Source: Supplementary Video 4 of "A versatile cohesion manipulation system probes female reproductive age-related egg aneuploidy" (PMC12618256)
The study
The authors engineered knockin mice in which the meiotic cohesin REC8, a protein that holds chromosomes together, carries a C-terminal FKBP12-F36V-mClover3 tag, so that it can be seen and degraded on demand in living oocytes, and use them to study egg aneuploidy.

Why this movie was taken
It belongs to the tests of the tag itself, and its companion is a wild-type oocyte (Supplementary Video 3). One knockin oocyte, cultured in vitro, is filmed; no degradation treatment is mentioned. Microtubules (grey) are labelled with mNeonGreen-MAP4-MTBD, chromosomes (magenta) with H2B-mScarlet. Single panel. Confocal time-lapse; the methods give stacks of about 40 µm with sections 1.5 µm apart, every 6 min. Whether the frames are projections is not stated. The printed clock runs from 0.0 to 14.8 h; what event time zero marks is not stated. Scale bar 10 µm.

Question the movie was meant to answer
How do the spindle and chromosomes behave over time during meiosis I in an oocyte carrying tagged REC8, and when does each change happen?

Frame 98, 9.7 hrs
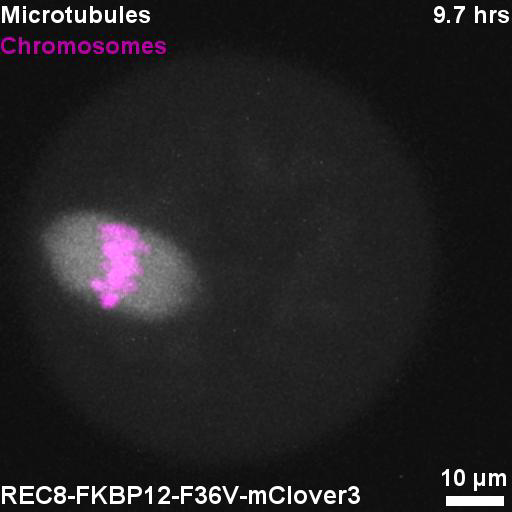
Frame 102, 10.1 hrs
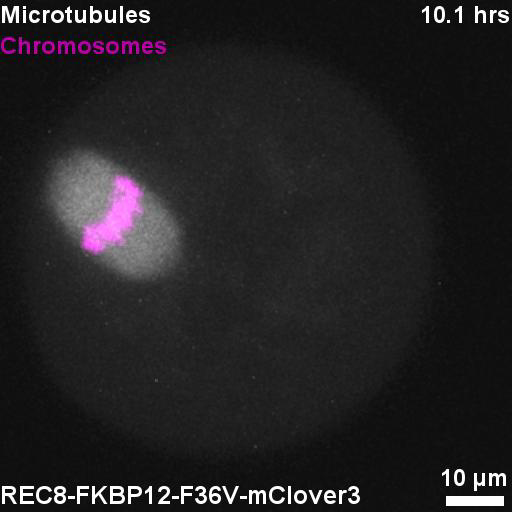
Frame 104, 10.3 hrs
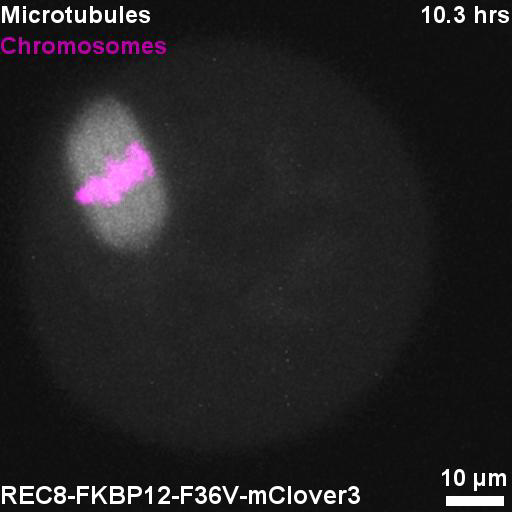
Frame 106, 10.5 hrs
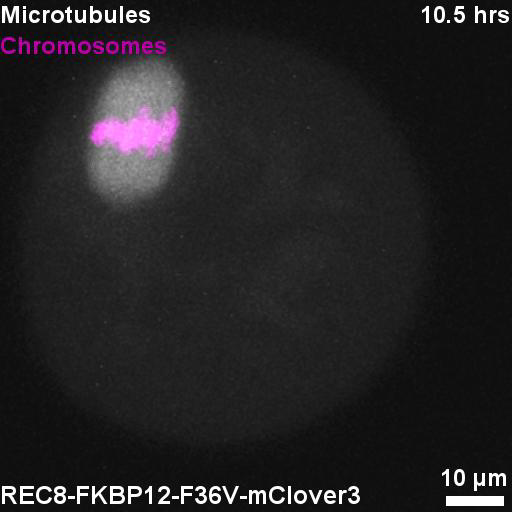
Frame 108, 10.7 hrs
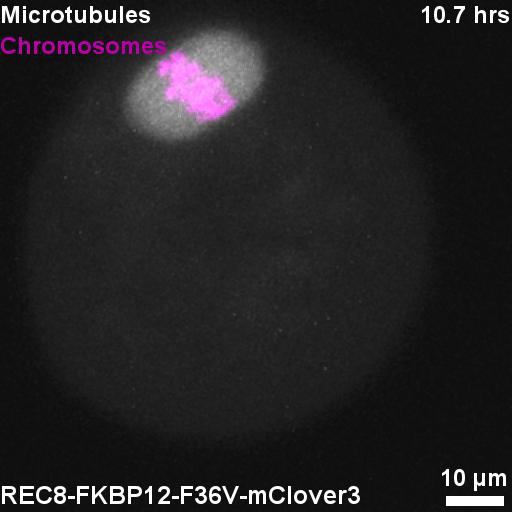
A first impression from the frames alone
The spindle speeds up around the cortex and tips side-on shortly before anaphase. Seen: after hours of modest motion, the spindle travels about 8 µm around the cell in 24 min, then about 7, 8 and 13 µm in successive 12 min steps. Its axis turns from about 25° to 73° off the cell radius while the plate stays single. The cytoplasm turns the same way by only about 5-10° per interval. The plate splits six minutes after the last of these frames. Established: formin-driven actin and cortical actomyosin flow position this spindle, and CDK1 falls as cyclin B is destroyed before separase acts. Inference: the acceleration may mark early APC/C activation, with falling CDK1 unleashing cortical actin or streaming before cohesin is cut. It could also be an unstable spindle slipping along the cortex, or out-of-plane roll.

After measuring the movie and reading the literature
Spindle races around the egg's edge before division
In the hour before chromosomes separate, in one of the two mouse egg cells filmed this way, the spindle speeds up, swings nearly a quarter of the way around the cell and turns side-on, while the cell contents turn the same way by less than half as much.

The cause proposed by the first reader cannot be tested here: the movie has no cyclin, securin or actin reporter and no cortical landmark. The one possible repeat went against it: an accelerating run around the cortex up to anaphase occurs in 1 of 2 oocytes, the knockin and not the wild type. With one cell each, that is no evidence for a tag effect.

The motion itself is real. The knockin spindle sits off-centre for hours, moving a median of 0.7 µm per 12 min relative to the cell. It starts to creep about 1.8 h before homologues part, pauses, and from about 45 min before accelerates: 4.8, 6.1, 7.6 and 11.8 µm in successive 12-min steps, ending one frame before chromosomes are seen apart. Tracking the chromosomes alone agrees. The spindle covers 83° of the circumference and tips from about 27° to 73° off the radius, outer pole leading, with nearly constant length, so it stays in plane. Anaphase begins side-on; in the next frame the tilt has halved.

The cytoplasm turns too. At middle depths it rotates 33-40° in the same direction, above chance at all ten steps, also away from the spindle, and without such turning in an earlier quiet window. The outermost layer reads 79°, nearly the spindle's own value, but weakly, and it is unreadable away from the spindle. So the spindle outruns the middle cytoplasm; whether it outruns the cortex is open, and rotation of the oocyte surface remains a rival.

The wild-type spindle also makes a fast move, but across the interior, slowing about 0.6 h before anaphase, with only a smaller shift at onset and no net turn of its cytoplasm. Published tracking finds roughly constant speed before anaphase. A published rise of cytoplasmic actin before anaphase I, alongside cyclin loss, fits the slow phase here, while its steep phase comes later than the steep motion.

The passages and figures opened in the source paper do not describe the motion; Extended Data Fig. 2A appears to show both oocytes with spindles turned flat, which would hide it (by eye).

Nearest is the spindle spin around the periphery in 10/35 activated eggs given a PLK1 inhibitor; radial streaming-assisted migration and tilted anaphase I spindles are also known. What is left as new is one untreated meiosis I oocyte doing this before anaphase: a new case of a known kind, worth counting in more cells.

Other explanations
(1) Whole-oocyte or cortical rotation carrying the spindle, with the interior lagging. For: interior turns 33-40° the same way; the outermost annulus reads 79°, near the spindle's 83°, though weakly. Against: one outline bulge stays at about 140°, and the spindle axis turns 128°. No landmark, so not excluded. Likelihood 0.3.
(2) Off-axis spindle slipping along the cortex, unrelated to cell-cycle timing. For: timing differs in wild type; non-perpendicular spindles at anaphase I are known. Against: smooth, one-directional, fastest in the last step before the split; n=1 so this may be chance. Likelihood 0.3, overlapping with the best reading.
(3) Out-of-plane roll or projection. Against: length changes by under 2 µm and the plate stays edge-on. Below 0.05.
(4) Drift. The cell shifts about 4 µm, was subtracted, and the plate gives the same result. Below 0.02.
(5) REC8 tag effect. The knockin does it and the wild type does not, but with one oocyte each this cannot be tested; the paper finds no difference in lagging or completion. About 0.05.

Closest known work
Nearest in motion: PMC8448345 (Dehapiot 2021, passages opened). After metaphase II activation with PLK1 inhibitor, 10/35 spindles 'spin around the cell periphery', parallel to the cortex. Differs: meiosis II, after chromatid separation, drug-treated.
Nearest in stage: PMC6168559 (Wei 2018, passages opened). Two-step actin rise before anaphase I; spindles tilted at anaphase. Differs: no accelerating run around the cortex in passages read.
PMC7341875 (Wei 2020, opened): speed roughly constant before anaphase, about 8-fold rise just after. Differs: here the rise precedes the split.
PMC6959240 (Duan 2020, opened): fast Arp2/3 streaming phase toward the cortex. Differs: radial.
PMC9993042 (opened): PLK1 and cortical actin; no such motion in passages read.
PMC3179692: abstract only.
Left as new: one untreated meiosis I oocyte in which the run around the cortex accelerates until the frame before anaphase.

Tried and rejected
Rejected drift, splices and out-of-plane roll. Withdrawn: my first draft said at least half the spindle's travel is its own; the outermost annulus (79°, weak) does not allow that. Innermost annulus discarded because it drifts in the quiet window. Outline shape gave no true cortical landmark; the wild-type outline fit is poor before about frame 90. Ten searches of open-access titles and abstracts found no matching meiosis I report; Yi 2011, Yi 2013 and Wang 2020 were not opened.

